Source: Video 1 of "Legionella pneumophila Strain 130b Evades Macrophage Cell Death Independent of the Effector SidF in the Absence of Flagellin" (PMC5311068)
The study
The authors use live-cell imaging of mouse bone marrow-derived macrophages to follow cell viability, mitochondria and caspase activity over about three days, mostly during infection with the bacterium Legionella pneumophila, and test which host death pathways are involved.

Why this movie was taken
It is the drug-treated comparison for companion movies of infected macrophages. The cells receive cycloheximide, which blocks protein synthesis, instead of bacteria (2 µg/ml in the matching figure; the movie caption gives no dose). Single panel, bright field overlaid with fluorescence. Red: TMRM, a dye held by active mitochondria according to their membrane potential. Blue: Draq7, a DNA dye that cannot cross an intact plasma membrane and so marks dead cells. Green: a fluorescent substrate reporting caspase-3/7 activity. 10x objective, one image every 60 min; the printed clock runs from 0 to 71 hours. Scale bar 20 µm.

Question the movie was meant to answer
Do mitochondrial signal, caspase-3/7 activity and membrane integrity change in macrophages under cycloheximide, and if so when, and how do any changes relate in time?

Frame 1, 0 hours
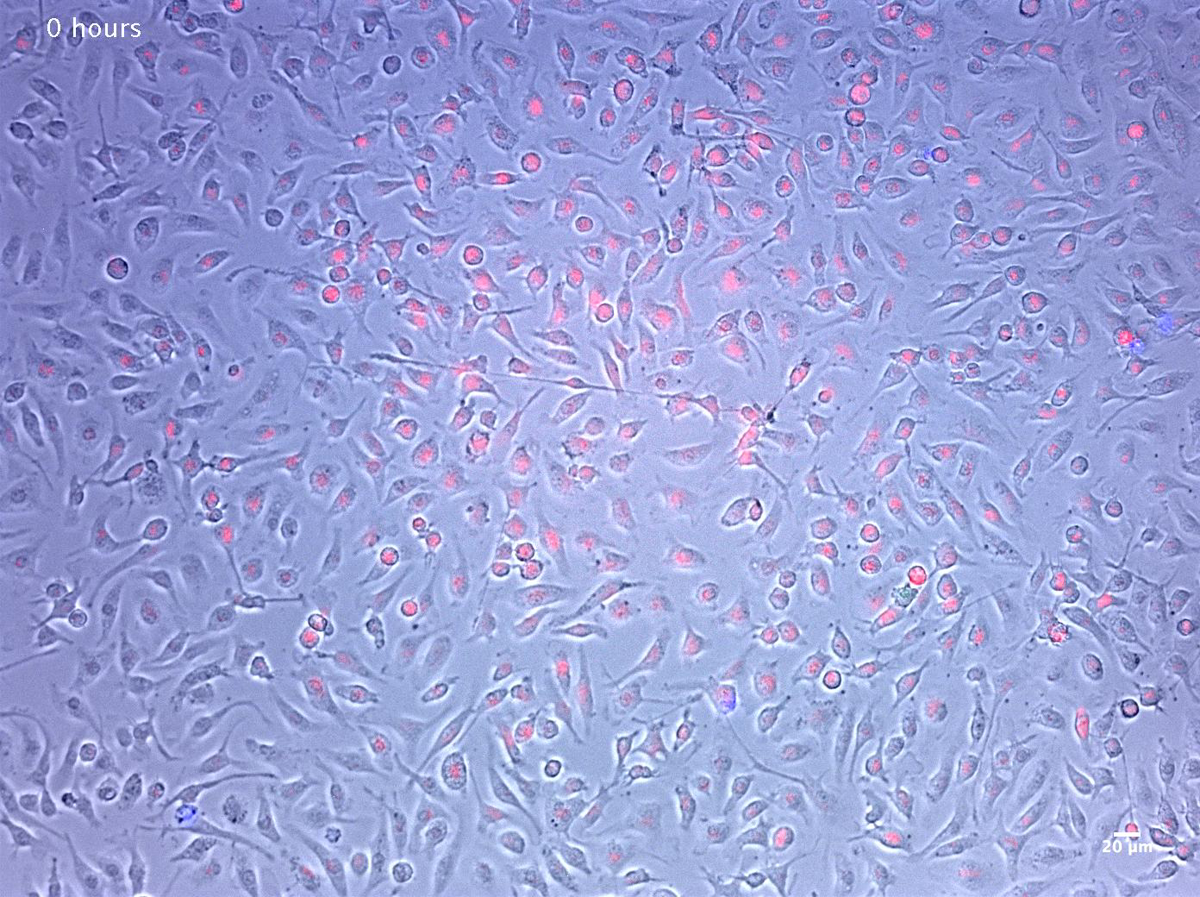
These mouse bone marrow-derived macrophages are adherent phagocytes, and each one stays alive by keeping three things in order. Respiring mitochondria hold a voltage across their inner membrane, which retains TMRM; caspase-3 and -7 remain as inactive precursors; and the plasma membrane keeps Draq7 away from DNA. Cycloheximide stalls ribosomes, so proteins with short lifetimes are not replaced. In other cells these include the survival proteins Mcl-1 and cFLIP, whose loss can free Bax and Bak to permeabilise mitochondria, release cytochrome c and activate caspases. The movie tests whether the macrophages follow such a course, and in what order the three readouts change.

At 0 hours the population is largely healthy. Most macrophages are spread or spindle-shaped with long processes, so their adhesions and cytoskeleton are intact; a minority are round, perhaps loosely attached. Many hold TMRM in the cell body, probably in mitochondria clustered around the nucleus, though brightness varies between cells and the weaker signal toward the field's edges may partly reflect uneven illumination. Draq7 marks only a few scattered cells or remnants, and one speckled cell shows caspase-3/7 signal. These few are probably background death from culture and handling, a baseline for what follows.

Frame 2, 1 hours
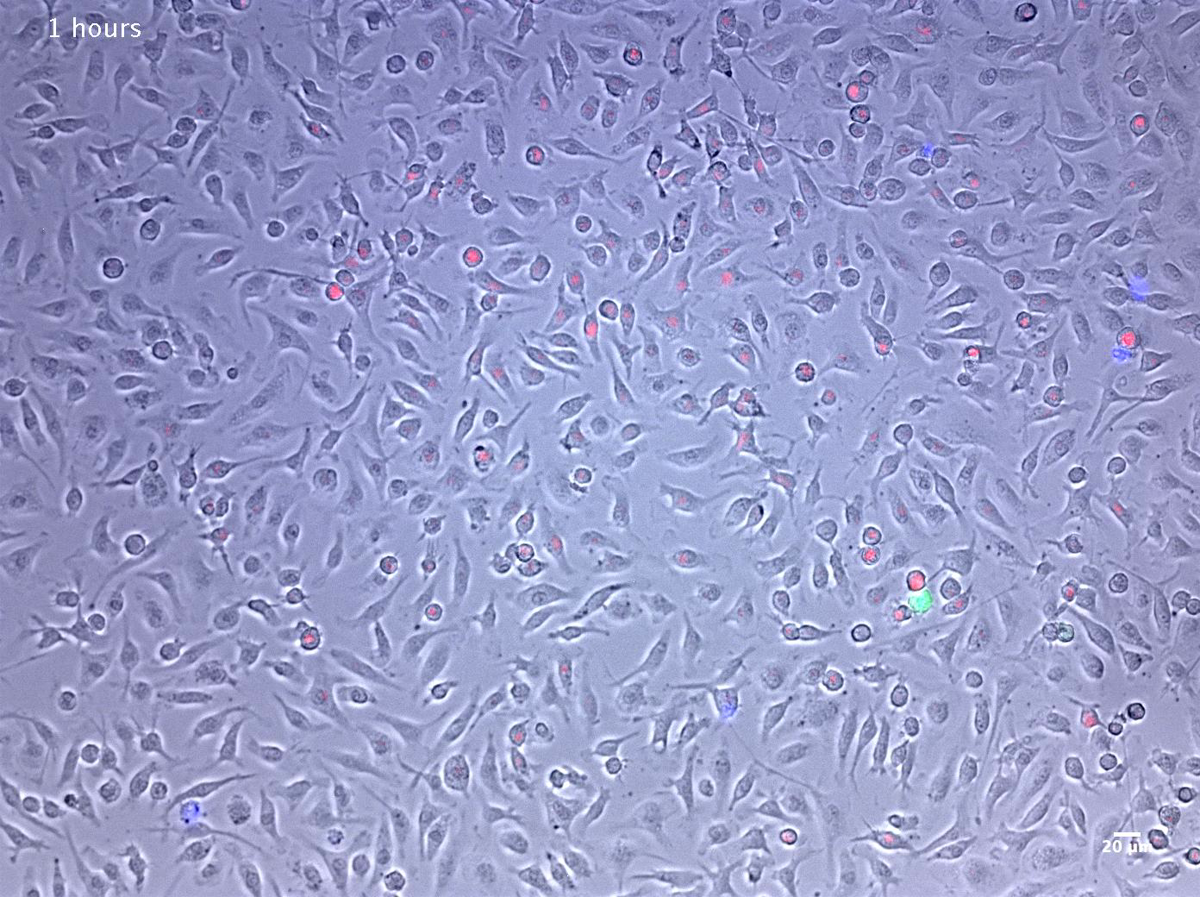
Most macrophages lose much of their TMRM signal within the first hour, yet they stay spread with long processes, and Draq7 still marks only a few cells or remnants. TMRM-bright patches fall from roughly 500 to 170. Their plasma membranes and adhesions are therefore holding, and this is not mass death. Companion cultures, infected instead of drug-treated, lose TMRM over the same hour, so the fall is not specific to cycloheximide. Dye re-equilibrating after loading, pumped out or bleached is more likely than drug-induced depolarisation, although a mild loss of voltage cannot be excluded. A minority, many of them round, keep bright TMRM, so retention differs between cells.

Caspase-3/7 has cleaved much more substrate in the cell that was faintly positive at 0 hours, now rounded and bright without obvious Draq7. A second cell nearby shows weak caspase signal where a TMRM-bright, speckled cell sat earlier, probably the same one, now without visible TMRM. Such isolated activation probably reflects cells already committed to apoptosis rather than a population response to cycloheximide.

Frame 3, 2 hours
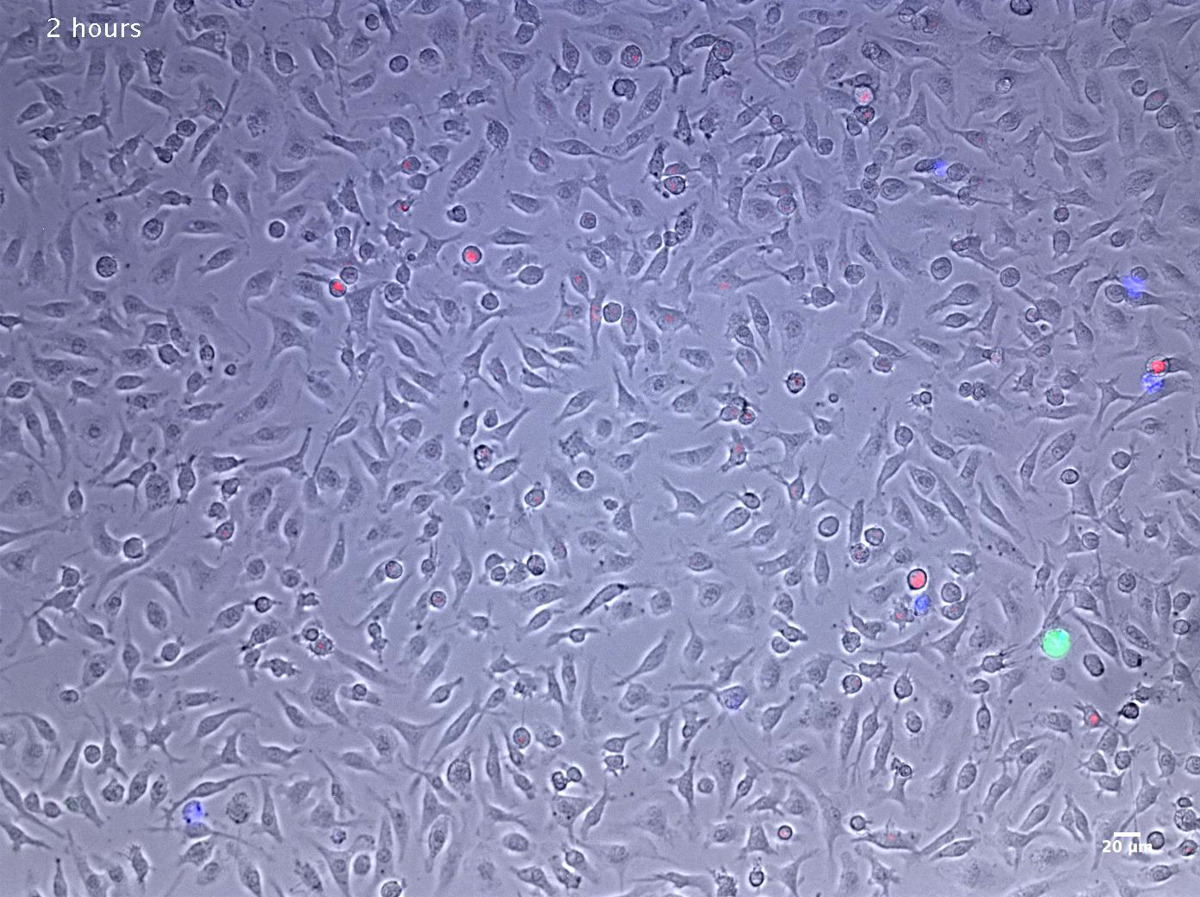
Two macrophages now appear to pass through apoptosis in the same order, about an hour apart. The cell with strong caspase-3/7 signal at 1 hour has shrunk to a Draq7-positive remnant without visible caspase signal. This fits secondary necrosis: caspases dismantle the cell first, then its membrane fails. The fluorescent product probably leaks out, or Draq7 displaces or masks it at the DNA, so loss of caspase signal here need not mean the enzyme switched off first. The weakly positive second cell is now swollen, round and intensely caspase-positive, so activation went from faint to strong within an hour, as expected when effector caspases amplify their own activation.

TMRM keeps fading in most other macrophages, which remain spread, Draq7-negative and caspase-negative. Such a shared decline without death still fits dye loss or mild depolarisation better than apoptotic mitochondrial failure. A few round cells keep strong TMRM.

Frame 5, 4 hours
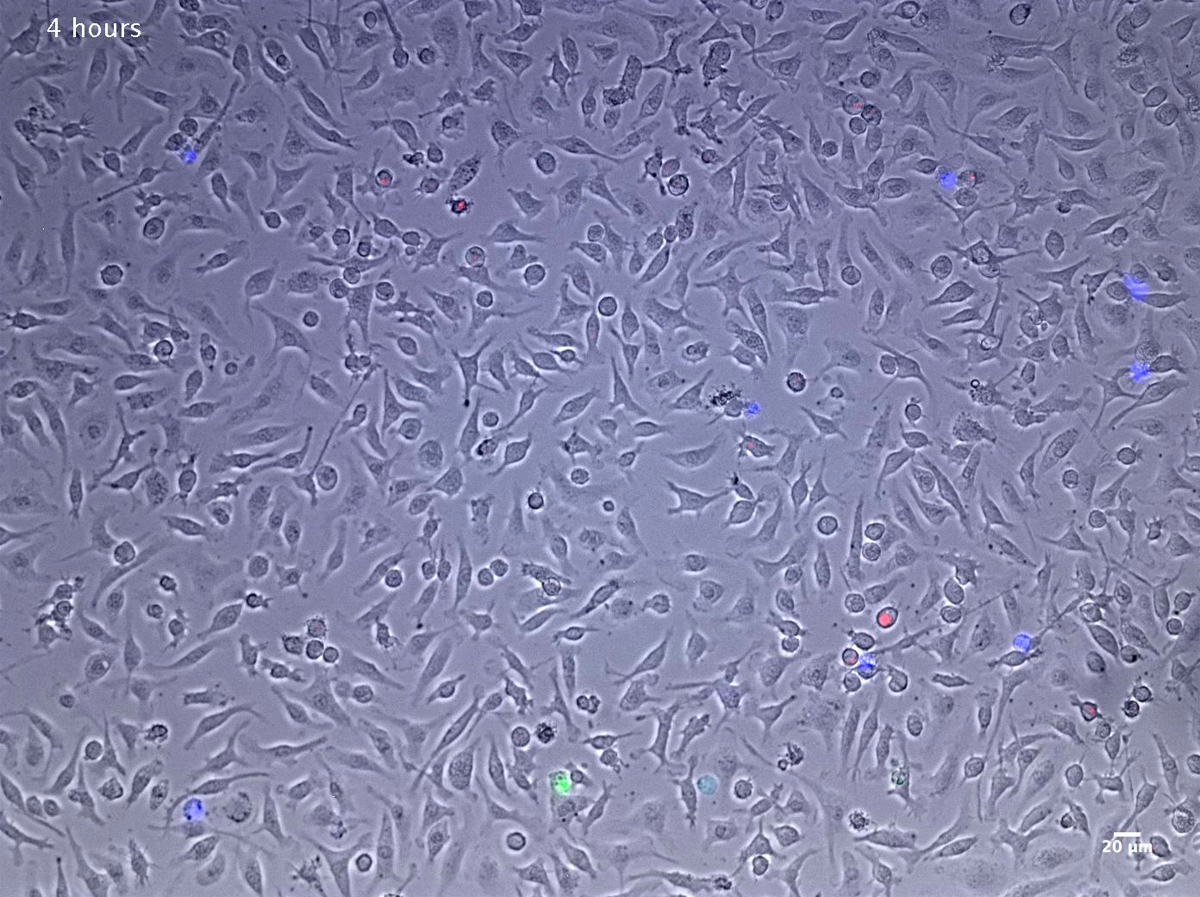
Apoptosis continues cell by cell, with caspase activation again coming before membrane failure. The swollen, intensely caspase-positive macrophage became Draq7-positive and lost its caspase signal by 3 hours, and by 4 hours it is a compact remnant, completing the sequence inferred earlier. Elsewhere, a faintly caspase-positive cell at 3 hours is replaced by a Draq7-positive body at 4 hours, while another brightens. A swollen, pale cell shows both signals weakly, perhaps leaking caspase product as Draq7 enters.

Two blebbing macrophages show bright TMRM at 3 hours and none at 4; one of them has gained speckled caspase signal, the other has neither death marker yet. This fits mitochondrial failure around caspase activation, but hourly sampling cannot order the two in the first cell, and nearly all macrophages lose visible TMRM over the same hour. More cells are now knobbly, possibly an early apoptotic stage, though most remain spread and Draq7-negative.

TMRM rebounds in many cells at 3 hours before almost vanishing by 4. Infected companion cultures show the same rebound and fall, so a shared imaging or dye effect explains it better than mitochondria recovering and failing together.

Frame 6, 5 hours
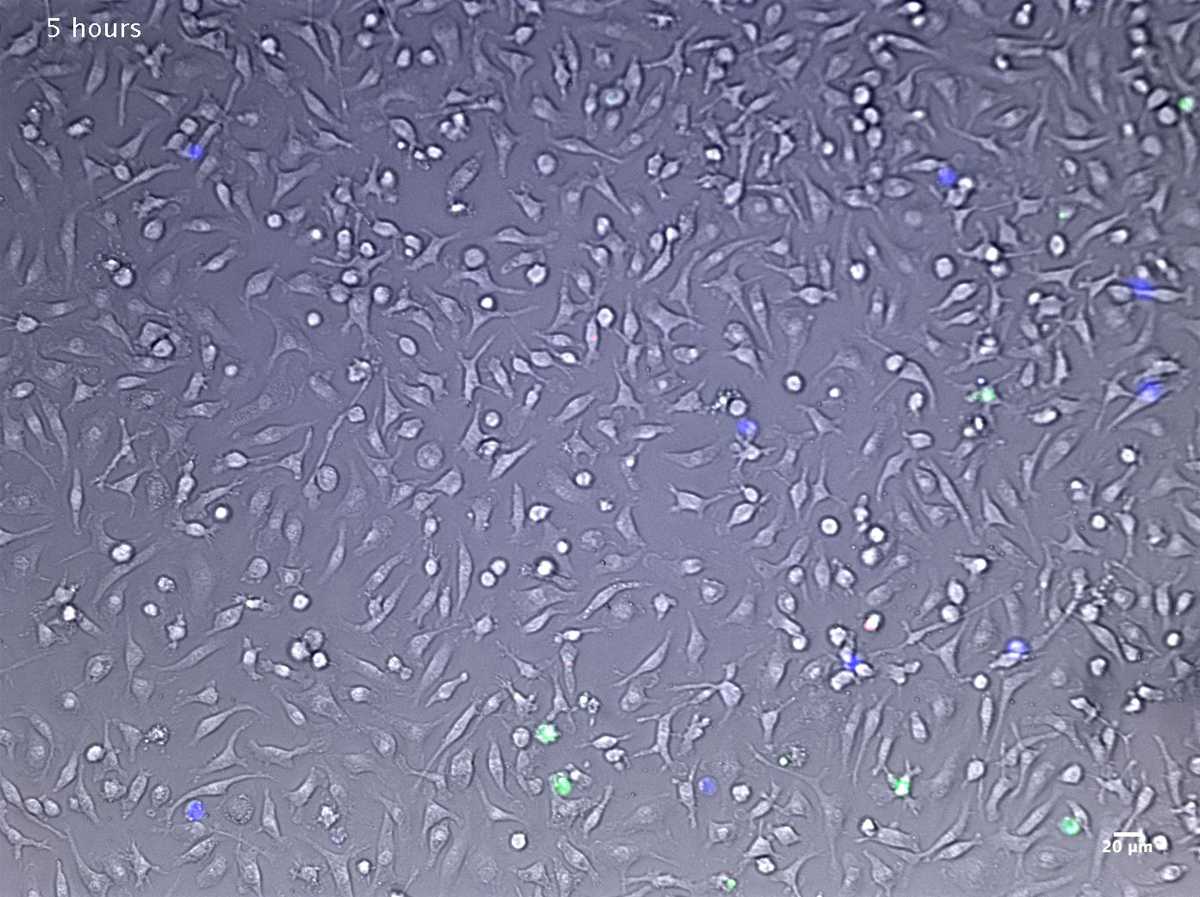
Effector caspases are now switching on in more macrophages, while membrane failure lags behind: about seven cells carry clear caspase-3/7 signal, up from two or three, yet the Draq7-positive count barely changes. Two cells that were knobbly and caspase-negative at 4 hours are now positive, which supports blebbing as an early apoptotic stage here. Another cell, blebbed with bright TMRM at 3 hours, is now a pair of compact bodies without either death signal, so shape and reporter do not always coincide.

The speckled cell that had lost TMRM now has stronger caspase signal, and the pale mixed cell has become Draq7-positive only, as expected if its product leaked out. One bright caspase-positive cell persists without Draq7, so its membrane has held for at least an hour.

The rise makes a drug response, perhaps through loss of short-lived survival proteins, likelier than I first suggested. Most macrophages remain spread. A focus shift brightens their bodies, but TMRM had already almost disappeared by 4 hours, before that shift, in cells that looked healthy; its absence therefore does not by itself mark a dying macrophage.

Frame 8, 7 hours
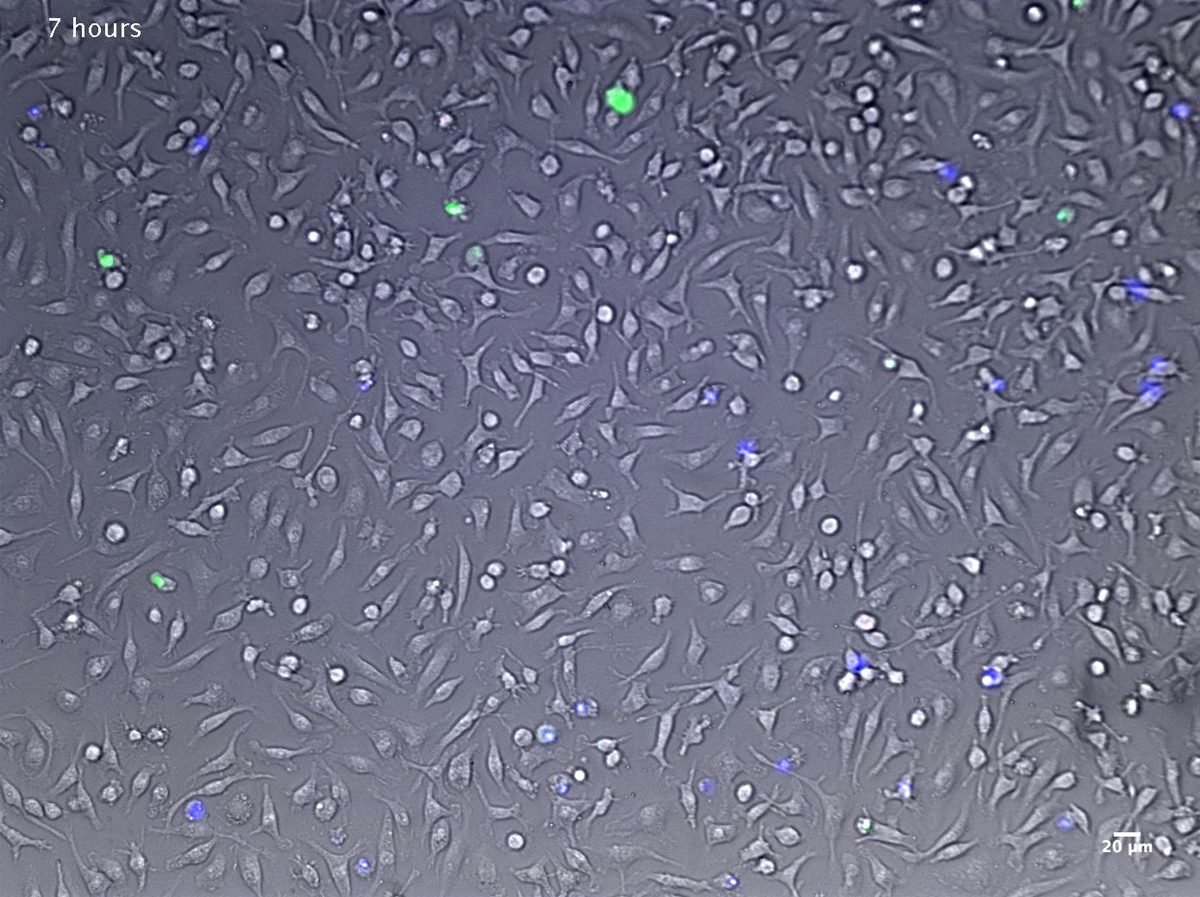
Membrane failure is now catching up with the earlier caspase activation. Draq7-positive bodies have more than doubled, to just over twenty, and nearly every macrophage that was caspase-positive at 5 hours is now a compact Draq7-stained remnant with little or no caspase signal. Two pass through a mixed stage at 6 hours, as expected if caspase product is lost while Draq7 enters. Two knobbly cells ran the whole course, becoming caspase-positive at 6 hours and Draq7-positive at 7, so late apoptosis can take only an hour or two; one is the cell that held TMRM while blebbing at 3 hours. These cells lie in a culture of other macrophages, which evidently have not yet engulfed and cleared them.

New cells keep entering, so the caspase-positive number stays near eight while corpses accumulate. Timing varies: one cell, faint at 5 hours and bright at 6, still carries signal, and another is swollen and intensely positive but excludes Draq7. Most macrophages remain spread and unmarked, perhaps with larger survival-protein reserves. When focus returned at 6 hours only about three cells showed TMRM, so the loss is not a focus effect; one round cell's signal, strong at 6, is faint at 7 only after focus shifts again.

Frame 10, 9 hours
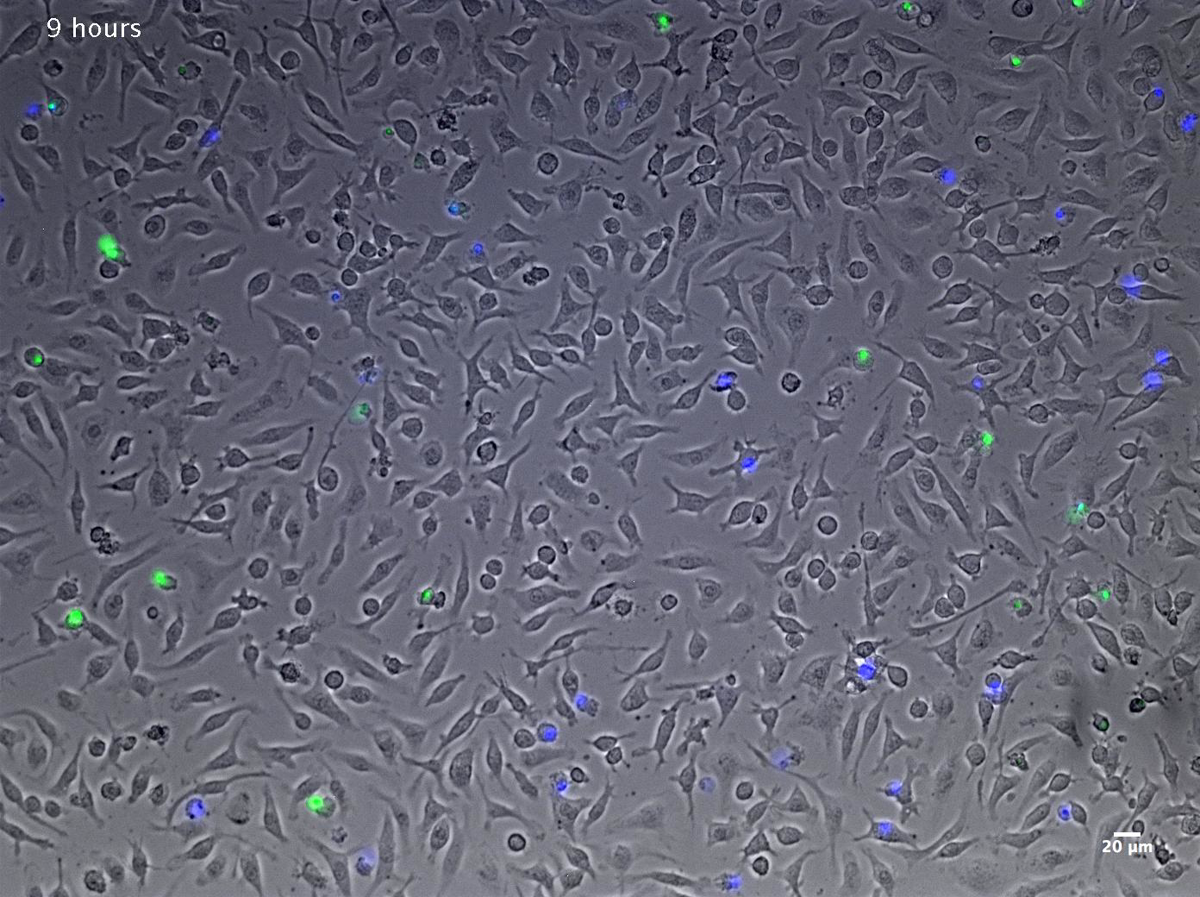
The population is entering apoptosis faster than its cells complete it. Caspase-3/7-positive macrophages rise from about eight to nearly twenty, some faint, while Draq7-positive bodies climb to between twenty and thirty. This widening recruitment fits survival proteins falling below threshold at different times in different cells, though the movie does not measure them.

The swollen, intensely caspase-positive macrophage excluded Draq7 through 8 hours, then collapsed to a weakly Draq7-stained remnant by 9. Two caspase-positive neighbours acquired Draq7 over the same hour, one still carrying traces of both signals. Another had already switched by 8 hours, so caspase activation still precedes membrane failure. At least three others have stayed caspase-positive since 7 hours without clear Draq7, so the one-to-two-hour late phase I gave earlier is too short for some cells.

Most macrophages remain spread and unmarked. The one round cell with clear TMRM at 8 hours shows none at 9, with focus unchanged, and a probable match at the same site carries neither death marker. That could be mitochondrial failure or dye loss, and one cell cannot decide it.

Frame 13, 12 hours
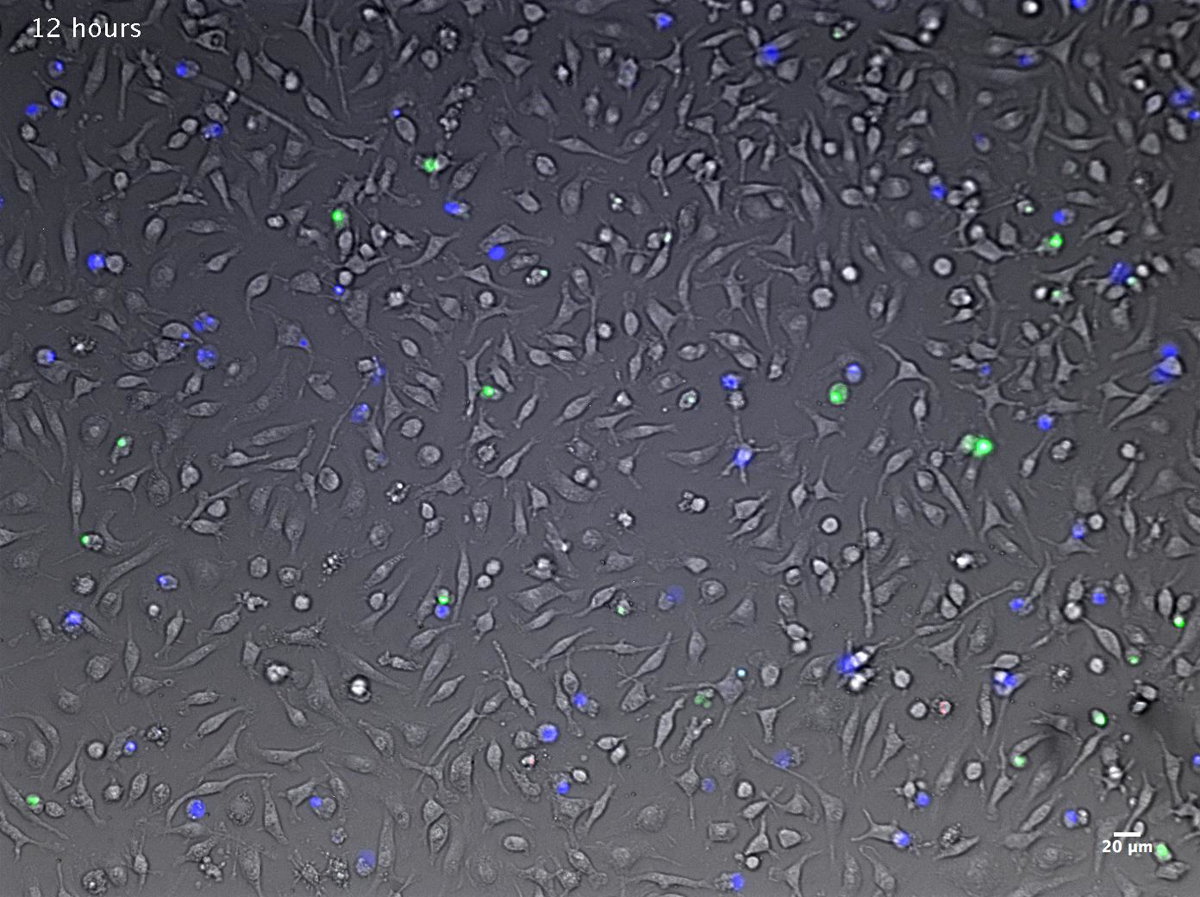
Apoptosis has settled into a steady flow, with membrane failure roughly matching new caspase activation. Draq7-positive bodies roughly double to about 50, while caspase-3/7-positive macrophages stay near twenty, some faint. With about nine cells completing death each hour, the implied caspase-positive stage averages two to three hours, longer than the estimate I gave at 7 hours.

Individual cells agree but vary: one was caspase-positive from 9 through 11 hours and Draq7-positive at 12, while another has excluded Draq7 throughout these three hours. Two adjacent, round, swollen caspase-positive cells at 11 hours are replaced by Draq7-stained bodies by 12. Swelling before rupture suggests water entry as ion control fails, possibly aided by caspase-3-cleaved gasdermin E, which contributes to secondary necrosis of drug-treated mouse macrophages [PMC6797504] but which this movie cannot test. Beside another dying cell, a small, faintly positive one brightened and swelled over two hours.

Most macrophages remain spread and unmarked. TMRM is clear in only two cells, both recently contracted and knobbly, and it appears between 11 and 12 hours at steady focus. Their mitochondria must still hold some voltage, so macrophages without visible TMRM are not necessarily depolarised.

